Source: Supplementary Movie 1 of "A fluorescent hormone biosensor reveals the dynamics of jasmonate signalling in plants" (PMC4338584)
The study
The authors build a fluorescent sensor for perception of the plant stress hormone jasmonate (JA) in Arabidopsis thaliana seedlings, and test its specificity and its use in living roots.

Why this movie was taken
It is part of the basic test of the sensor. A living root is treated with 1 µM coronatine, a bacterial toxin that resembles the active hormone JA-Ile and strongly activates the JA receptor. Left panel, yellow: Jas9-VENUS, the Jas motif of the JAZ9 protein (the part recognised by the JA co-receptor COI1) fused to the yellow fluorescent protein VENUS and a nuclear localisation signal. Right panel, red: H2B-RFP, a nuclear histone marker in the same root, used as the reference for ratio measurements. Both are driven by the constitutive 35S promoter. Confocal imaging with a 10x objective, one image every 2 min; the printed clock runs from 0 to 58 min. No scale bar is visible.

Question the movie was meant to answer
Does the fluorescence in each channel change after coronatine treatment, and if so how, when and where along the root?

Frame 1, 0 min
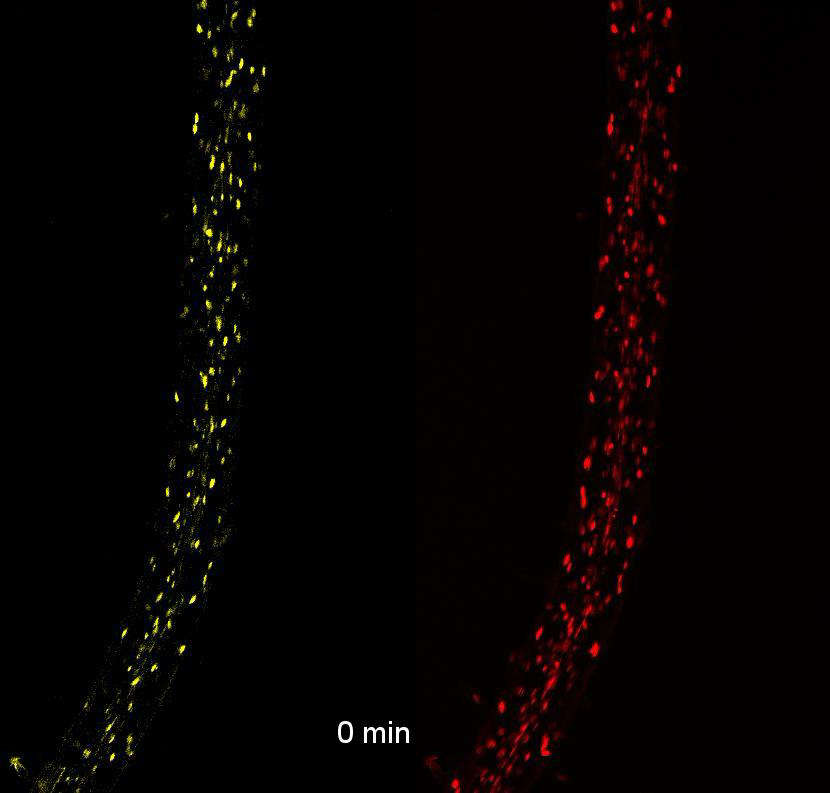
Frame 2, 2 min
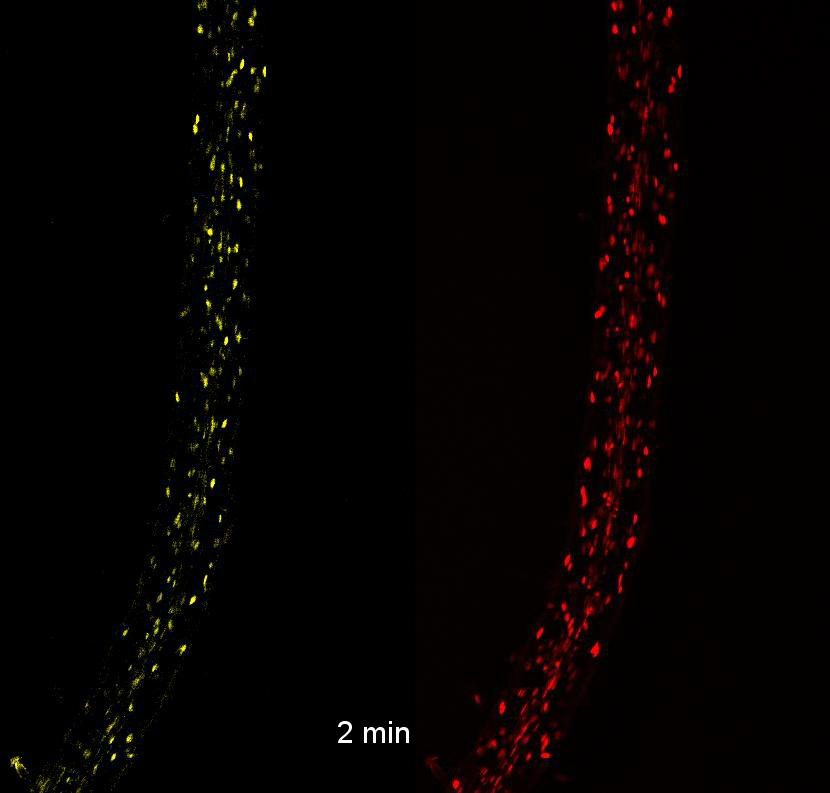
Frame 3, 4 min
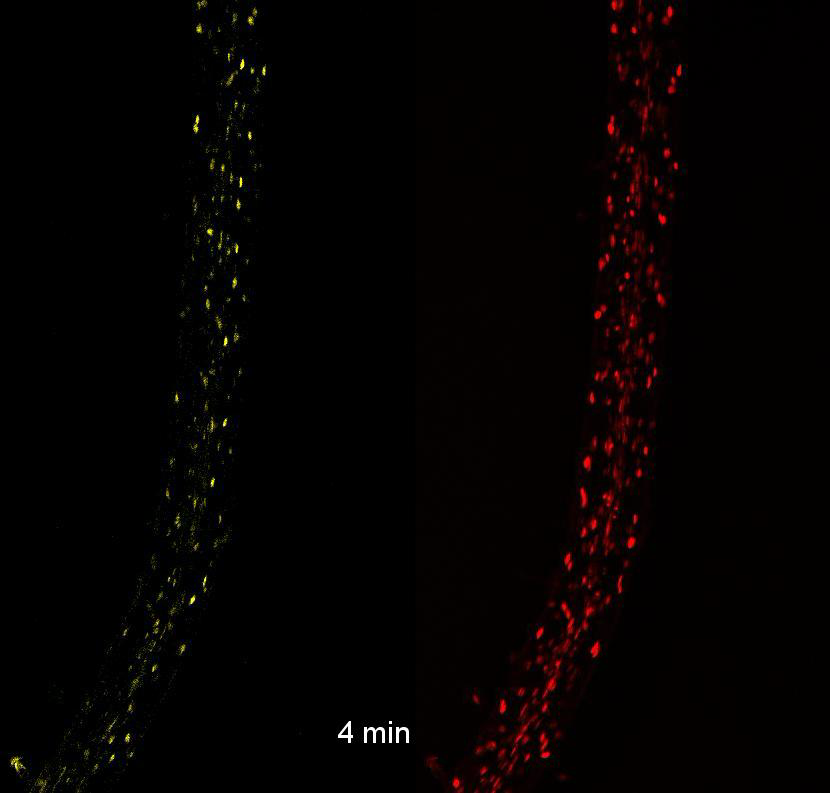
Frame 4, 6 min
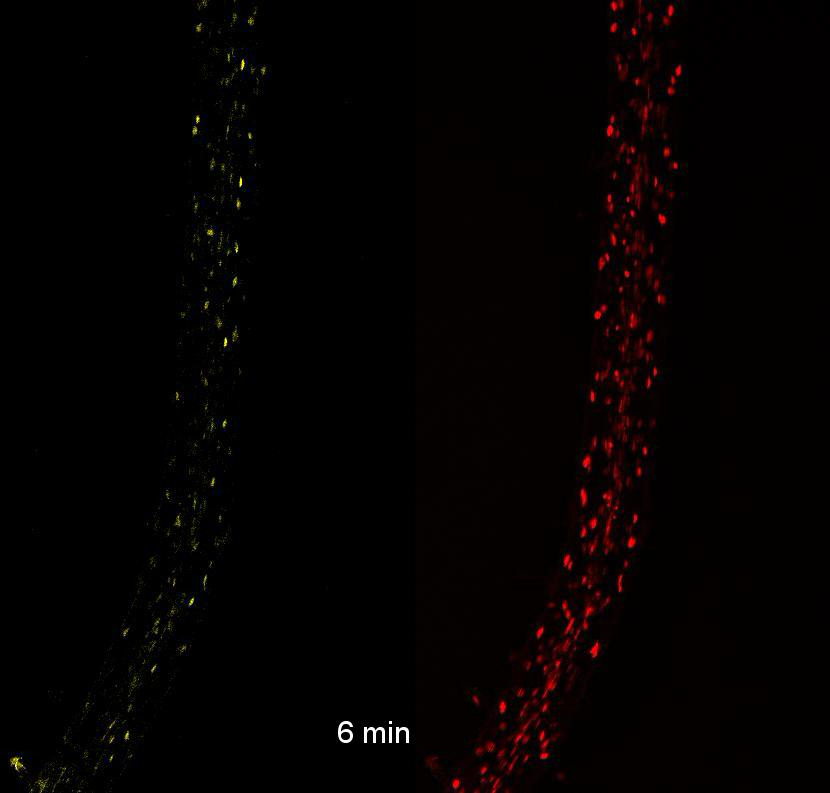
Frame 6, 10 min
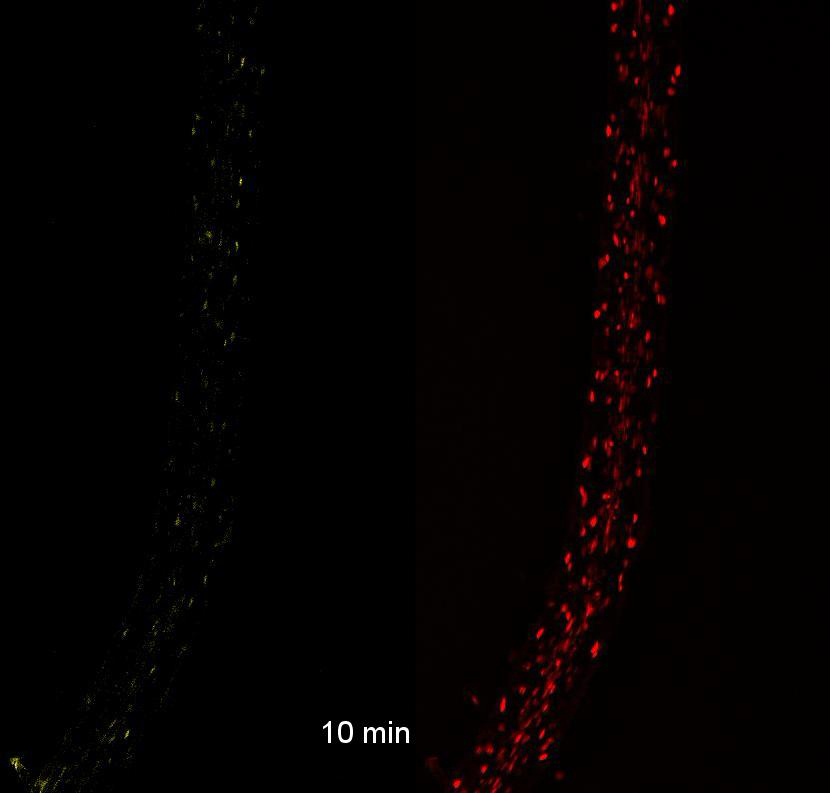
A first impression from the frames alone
Central cells lose Jas9-VENUS as early as the outer cells. The frames show narrow, lengthwise central nuclei dimming by 2 min and mostly faint by 4 to 6 min, while some flank nuclei are among the slowest. Coronatine arrives from the medium, so a simple diffusion delay or an effective endodermal barrier predicts that outer cells respond first. As inference, coronatine may enter symplastically or cross membranes quickly, central cells may have more COI1 activity per sensor molecule, or coronatine was already inside the tissue when the clock started. Layers overlap at 10x, so assignment to the stele is only probable.

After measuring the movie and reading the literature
Coronatine reaches root's central nuclei without visible delay
In the one root filmed, nuclei along the middle lost the jasmonate sensor no later than nuclei near the edges after coronatine was added, but without depth information it is untested whether these middle nuclei lie in the root's core.

Tests that would decide the biology cannot be run on this movie: there are no tissue markers, depth series, repeat roots or untreated baseline. What follows concerns one root.

Jas9-VENUS is destroyed when a cell perceives active jasmonate or its mimic coronatine. If coronatine enters from the medium and inner layers are shielded, edge nuclei should fade first. The first reader saw no such order.

I tracked 138 nuclei and placed each between midline and edge. By the outer median half-time, 64 of 80 central nuclei had lost half their signal. Medians were 3.65 min at the centre and 5.11 min at the edge. The root outline supports the midline used to within 8% of the half-width, and a planted 2 min central delay was detected. So these central nuclei are not later.

That they are earlier is not secure. Divided by H2B-RFP, the medians are 4.08 and 4.93 min, p=0.15, although time to 70% still differs. The trend across all positions is not significant, and once brightness, size and side are included, side matters and distance from the midline does not. Left nuclei fade before right ones (rho 0.28, p=0.0008), and on the left centre and edge do not differ. One-sided delivery or a tilted section could do this. The claim that flank nuclei are among the slowest fails for the edge: 1 of the 14 slowest lies there.

The inference is partly supported. By my estimate free diffusion across 60 µm takes a minute or less, too short to see here, so simple diffusion is not contradicted. A barrier that cuts the central dose several-fold is disfavoured, since response speed still depends on dose near 1 µM (Fig. 1d). That holds only if the nuclei are in the stele and equally sensitive. Route and mechanism are untested.

The paper pools nuclei for coronatine and separates inner from outer only after wounding, where inner leads. I measured the same order in the wound movie, with noisy tracking. Stele-weighted JAZ1-GUS loss after salt or JA is published. Radial timing for coronatine did not appear in my searches.

The widest reading left is that inner tissue responds sooner whatever the supply route, weakening inner-first timing as evidence for vascular travel. The side trend and the RFP-normalised result speak against it; I give it 0.1. What remains is modest: no resolvable inward delay in one root.

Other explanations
Probabilities overlap, as several can hold together.
1. Many central-looking nuclei are epidermis or cortex above the stele (0.4). For: 10x, overlapping layers, no marker. Against: weak; narrow central nuclei fade about as fast as wide ones (3.38 vs 3.95 min, p=0.14).
2. Delivery from one side or a tilted section causes much of the centre-edge difference (0.5). For: left-right trend; on the left, centre and edge do not differ (3.35 vs 3.87 min, n=43 and 12, p=0.58). Against: the right leans the same way (4.43 vs 5.62, p=0.09) and the left edge is not faster than the centre.
3. Display clipping, saturation or central signal loss from optics (0.4 for a contribution). For: RFP falls more in the centre (0.83 vs 0.93 at 10 min), and RFP division weakens the effect. Against: slopes fitted with an intercept are still lower in the centre at 2 min, 0.76±0.04 vs 0.91±0.08.
4. Higher COI1 activity per sensor in the stele (0.15). For: wounding is inner-first. Against: COI1-VENUS is reported homogeneous in most root cell types.
5. Coronatine already inside before clock zero (0.25). For: central signal is already down to 0.75 at 2 min, no baseline. Not testable.

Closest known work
Nearest: PMC4338584 (source, opened): same sensor, inner tissues lead after wounding. New here: only the centre-edge timing for coronatine from the medium, in one root.
PMC5301928 (opened, passages): JAZ1-GUS reduced along the root after salt or JA, activation mainly in stele and lower meristem. Differs: no minute-scale radial timing in those passages.
PMC3985517 (opened, passages): ABA sensor in perfused roots, a broadly expressed uniporter proposed. Differs: other hormone; no centre-edge timing in those passages.
PMC7923382 (opened, passages): external gibberellin accumulates along the root according to cell permeability. Differs: lengthwise, measured mainly in epidermis and cortex.
PMC12684920: not opened, abstract seen in search.

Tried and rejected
Drift and lengthwise position (rho -0.001) as causes. Wrong midline: outline agrees within 0.08 half-widths. Peak-tracking artefact: fixed windows give 3.57 vs 5.16 min, p=0.05. Brightness or saturation as the sole cause: direction persists in most subsets, but significance does not. Lag-exponential fits (central 0.5, outer 1.5 min) are below the sampling interval and not used. Rank regression with brightness, size and side: |u| not independent (z=1.5), side is (z=3.2).

